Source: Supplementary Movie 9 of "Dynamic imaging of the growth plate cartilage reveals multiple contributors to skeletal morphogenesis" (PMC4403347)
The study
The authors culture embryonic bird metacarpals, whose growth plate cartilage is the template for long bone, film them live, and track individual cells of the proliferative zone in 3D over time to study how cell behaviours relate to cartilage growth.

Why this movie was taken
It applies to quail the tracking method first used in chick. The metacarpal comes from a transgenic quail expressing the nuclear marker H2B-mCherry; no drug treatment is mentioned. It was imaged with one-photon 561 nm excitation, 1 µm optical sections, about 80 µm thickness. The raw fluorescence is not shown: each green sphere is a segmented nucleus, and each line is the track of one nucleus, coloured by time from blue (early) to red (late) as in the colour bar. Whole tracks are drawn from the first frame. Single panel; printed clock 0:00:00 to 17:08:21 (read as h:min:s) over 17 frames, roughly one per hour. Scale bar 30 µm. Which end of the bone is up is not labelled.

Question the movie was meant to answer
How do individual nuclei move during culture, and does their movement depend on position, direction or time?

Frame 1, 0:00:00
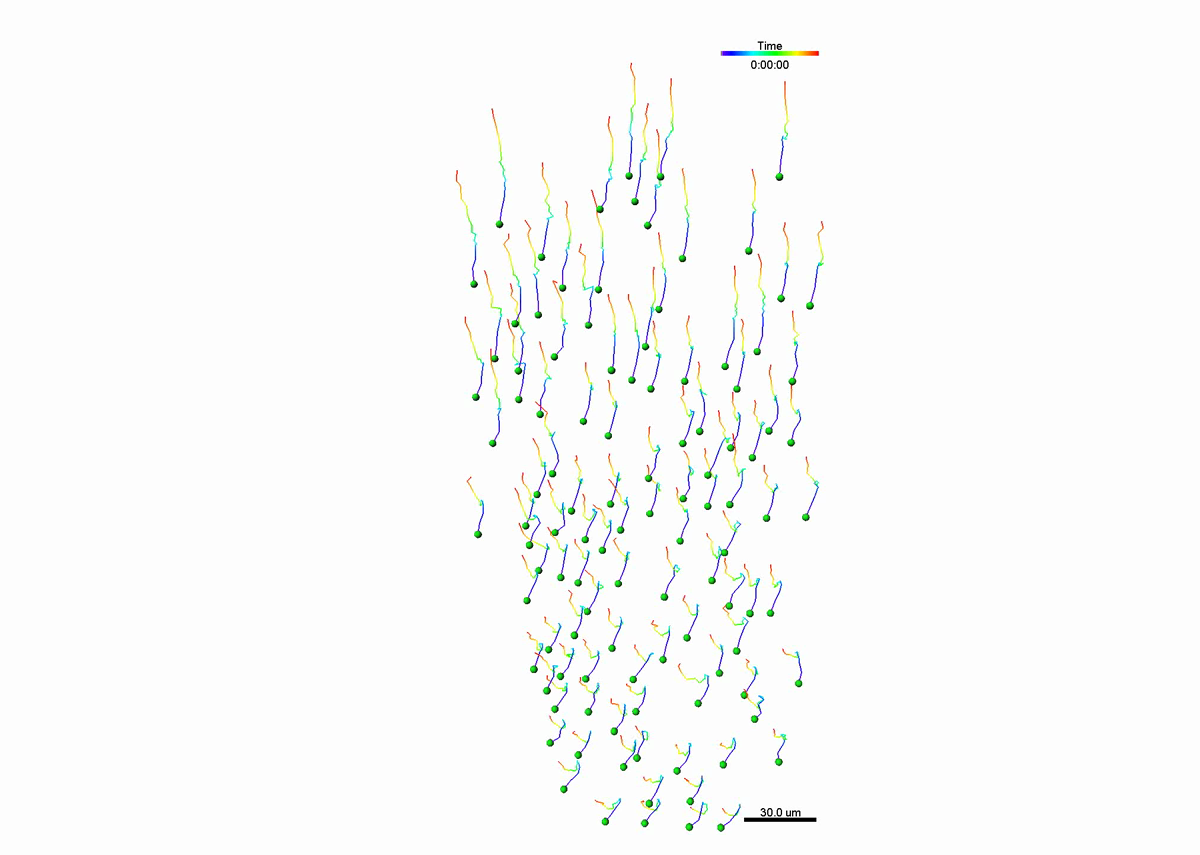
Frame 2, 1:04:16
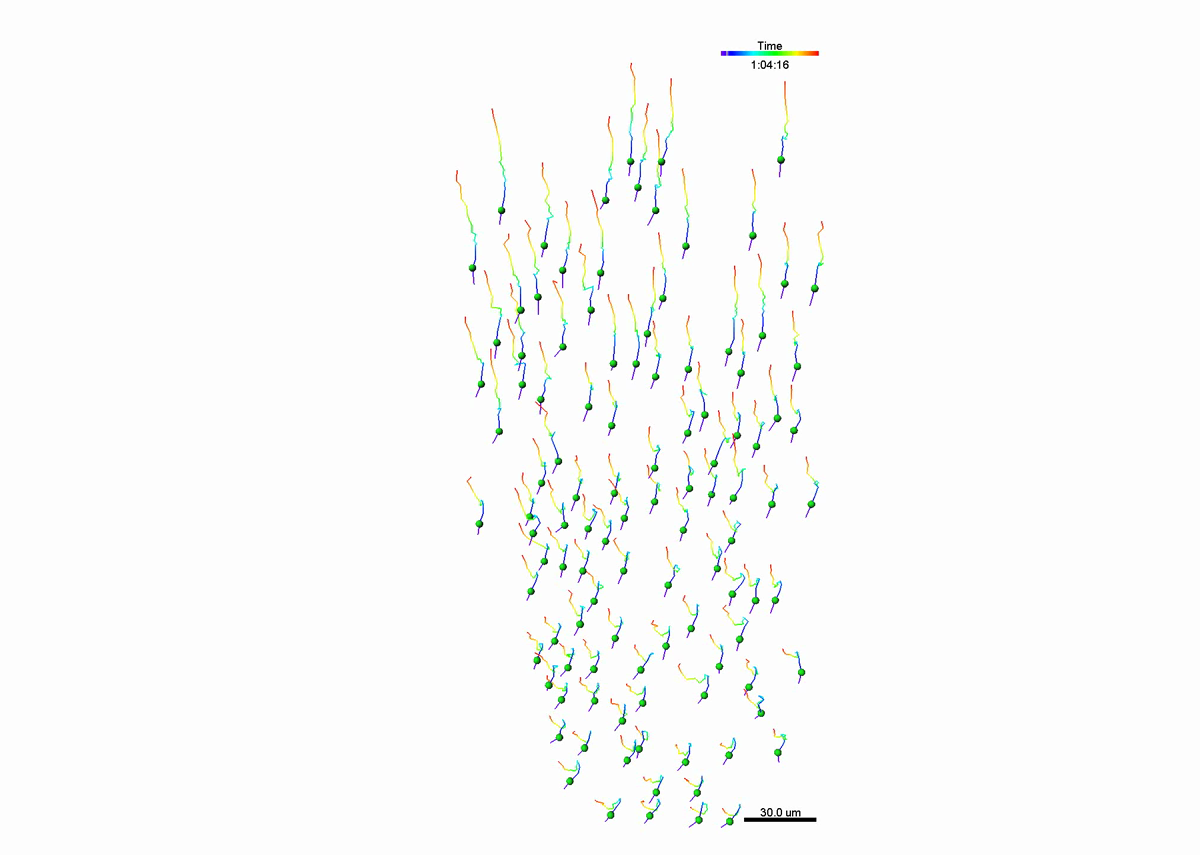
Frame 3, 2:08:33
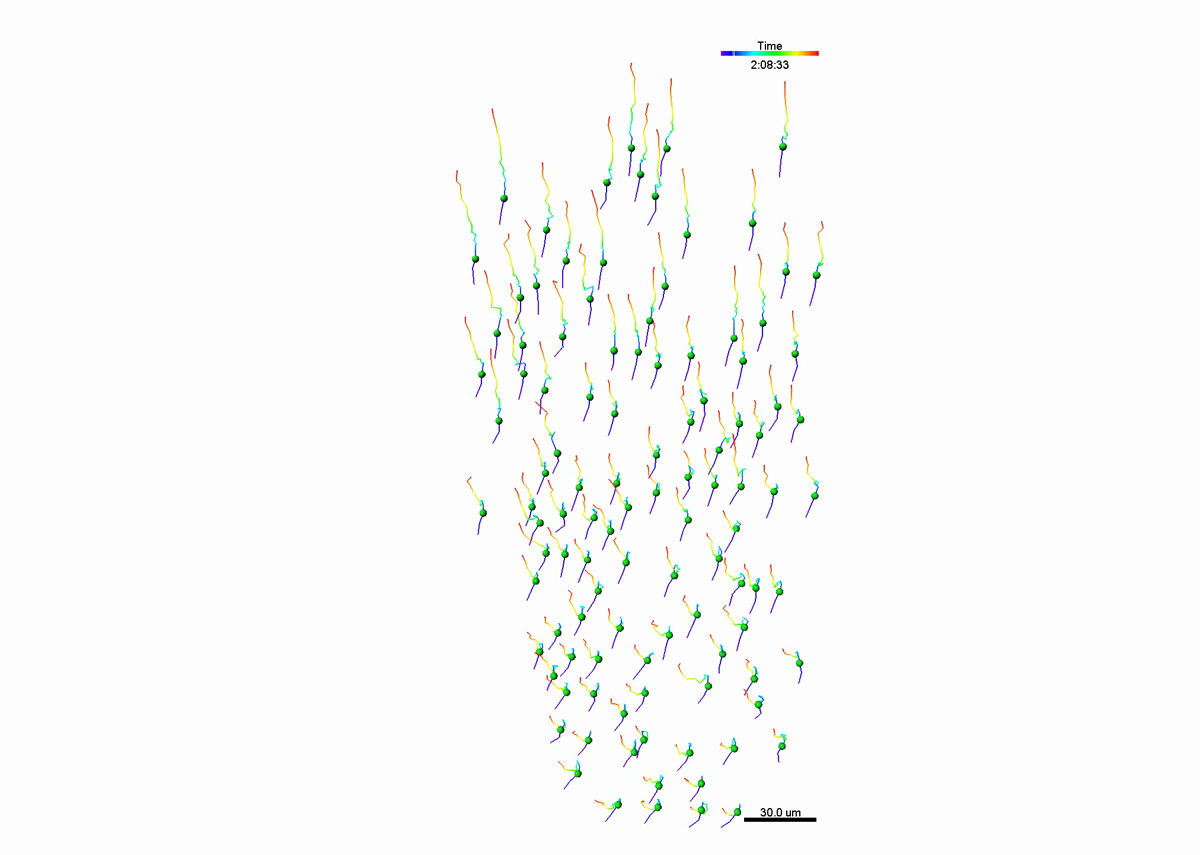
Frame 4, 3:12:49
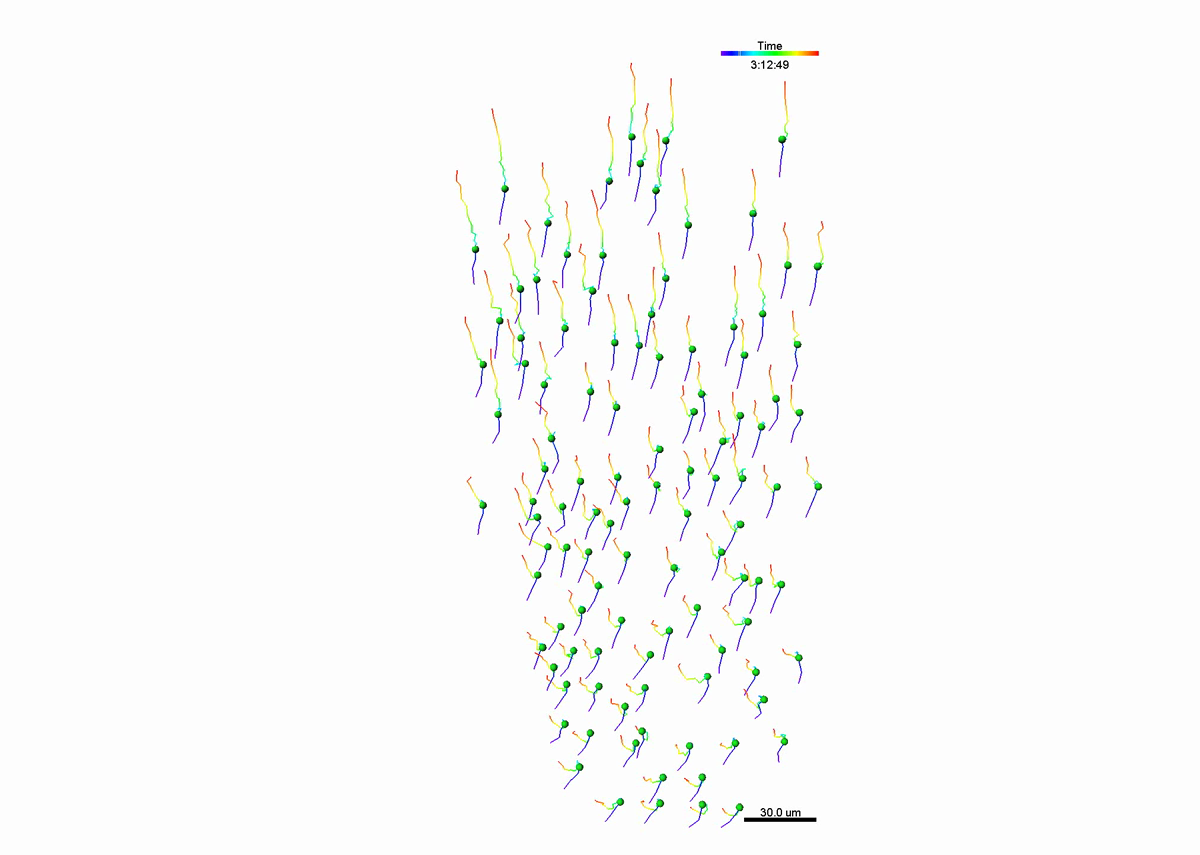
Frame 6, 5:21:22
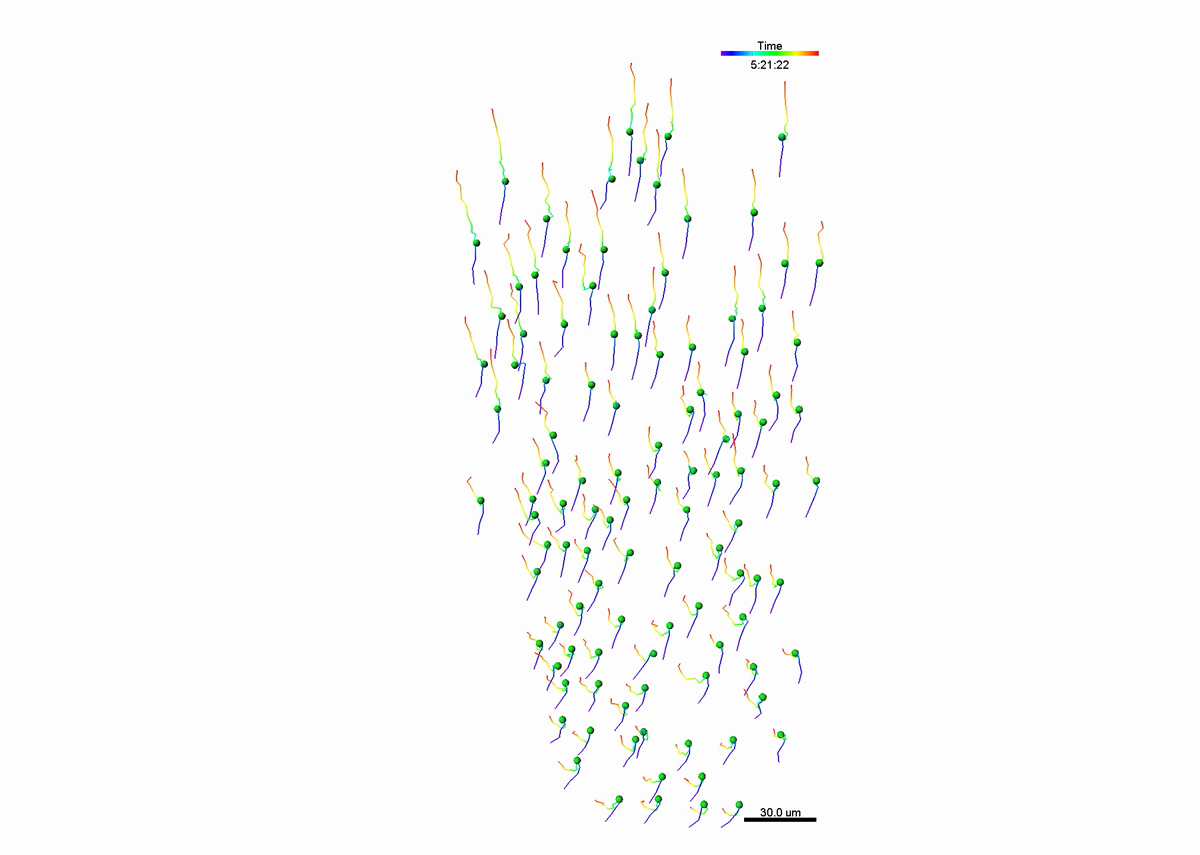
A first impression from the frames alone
Cartilage lengthens about 13% without narrowing or forming new columns. Frames: the ends separate by about 36 µm over roughly 270 µm of tissue. The outermost leading nuclei move about 5-12 µm apart across the width, mid-field ones slightly apart, and trailing ones do not measurably approach each other. Most side-by-side neighbours stay side by side, and no long columns appear. Established knowledge: lengthening by convergent intercalation needs narrowing in at least one transverse direction. Inference: over this period the proliferative zone probably elongates by adding volume (matrix or cell enlargement) more than by stacking cells. Narrowing in depth is hidden by the projection and could change this reading.

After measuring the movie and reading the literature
Young bone cartilage lengthens without narrowing in view
In one 17-hour quail culture, 109 tracked nuclei spread about 12-13% apart lengthwise and 2.5-3% apart sideways with little swapping of neighbours in the viewed plane, which the source paper already reports and credits mainly to added matrix; depth and matrix are not tested by this movie.

Cartilage can lengthen by cells squeezing in from the side, which narrows it, or by adding volume. The first reader saw about 13% lengthening without narrowing and inferred added volume.

What this movie cannot test comes first. Depth is hidden by the projection, and nuclei alone cannot separate matrix from cell enlargement.

In the viewed plane the observation holds. All 109 nuclei were followed through 17 frames, and the paths match the drawn tracks. The field stretched 13.1% lengthwise and 3.1% crosswise, or 12.1% and 2.5% after correcting the perspective display. Crosswise change is nil in the trailing third and about 4% in the leading third.

Some counts seem to speak against this: 33 of 86 crosswise neighbour pairs shortened and 36 of 288 neighbour links were lost. But uniform stretch plus the measured scatter gives 32 shortened pairs, and true convergence gives 54. Small-group classes also show 40% convergent, exactly what scatter gives. Lost links do exceed uniform stretch (36 against 19), so some local reshuffling or tracking error exists. That 0 of 87 crosswise pairs became lengthwise is weak evidence, because true convergence of this size would yield only one or two. Among eight dividing nuclei, seven sister pairs remain near crosswise and one turned to 65 degrees.

The interpretation is partly supported. Constant volume would need 13-14% thinning in depth. Quail depth paths fan out and tilt. In chick, outlying depth paths from the two faces run toward each other, which taken literally is narrowing, but many are flat or stepped like tracking faults. Matrix dominance rests on one chick region, where matrix rose 62% and cells 27%. I put added volume at about 80% for this specimen.

A rough chick track also lengthened without narrowing (1 of 1, weak linking).

This is the source paper's central result. Its abstract rejects convergent extension and credits matrix and cell enlargement; its quail plots show distances rising in both directions, about 4% and 13% as I read them; its summary drawing shows slight widening with greater lengthening. Later mouse work agrees on extracellular area gain and few embryonic columns, while a related metacarpal study finds sister pivoting and partial intercalation, so no general claim of no rearrangement is made.

The only unreported piece is the graded widening (p=0.004, one specimen), which depth drift or the bone's flare may explain. Real, sensibly read and already published: low score.

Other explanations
1. Convergence in depth, about 12%. FOR: no depth cell-cell distances plotted, though the text says extension in all directions; outlying chick z paths run inward. AGAINST: those paths look like tracking faults; chick box volume rises, although that box was bounded by four cells in the x-y view.
2. Widening is mostly projection, about 10%. FOR: perspective accounts for 0.5 of 3 points; z drift of about 10 µm could change magnification by a few percent (inference, assumed camera angle). AGAINST: the 3D-coordinate x plot also shifts. It would not by itself give narrowing.
3. In-plane convergent extension, under 2%. AGAINST: whole-field fit and pair lengths exclude it, with synthetic convergence recognised.
4. Division and sister stacking, under 5%. AGAINST: only 8 divisions are shown, 7 of 8 still near crosswise; paper rate under 7%, and mitomycin did not shorten chick bones. FOR: 1 of 8 turned to 65 degrees. Whether the 8 belong to the 109 was not shown; the 109 tracks do not branch. Stacking slower than 17 h is untested.
5. Passive flow into the wider end explains the graded widening but adds no volume.

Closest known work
NEAREST: PMC4403347 (source, opened in full): same specimen, observation and explanation. Left as new: only quail strain numbers and a tentative widening gradient.
PMC6037772 (passages opened): mouse ulna explant; in the proliferative zone area and extracellular part rise, cell part does not. Other species; cites the source.
PMC11509684 (passages opened): few columns in embryonic mouse growth plates; static clones.
PMC5634781 (passages opened): metacarpal live imaging; crosswise divisions, some sisters pivot into columns, partial intercalation inside multi-column clones. This counts against a general claim of no rearrangement.
PMC10444880, PMC5417851, PMC9296026: search listing only, not opened.

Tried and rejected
Sphere detection in Movie 9 itself (many hidden by lines). Polygon classes as a convergence test in quail (scatter alone gives 40%). Turned-pair counts as proof against convergence (control gives only 1.5). My earlier statement that the 8 divisions are among the 109 nuclei (not shown). Chick crosswise value as a firm number (sparse linking). Whole-field drift does not enter the affine stretch.

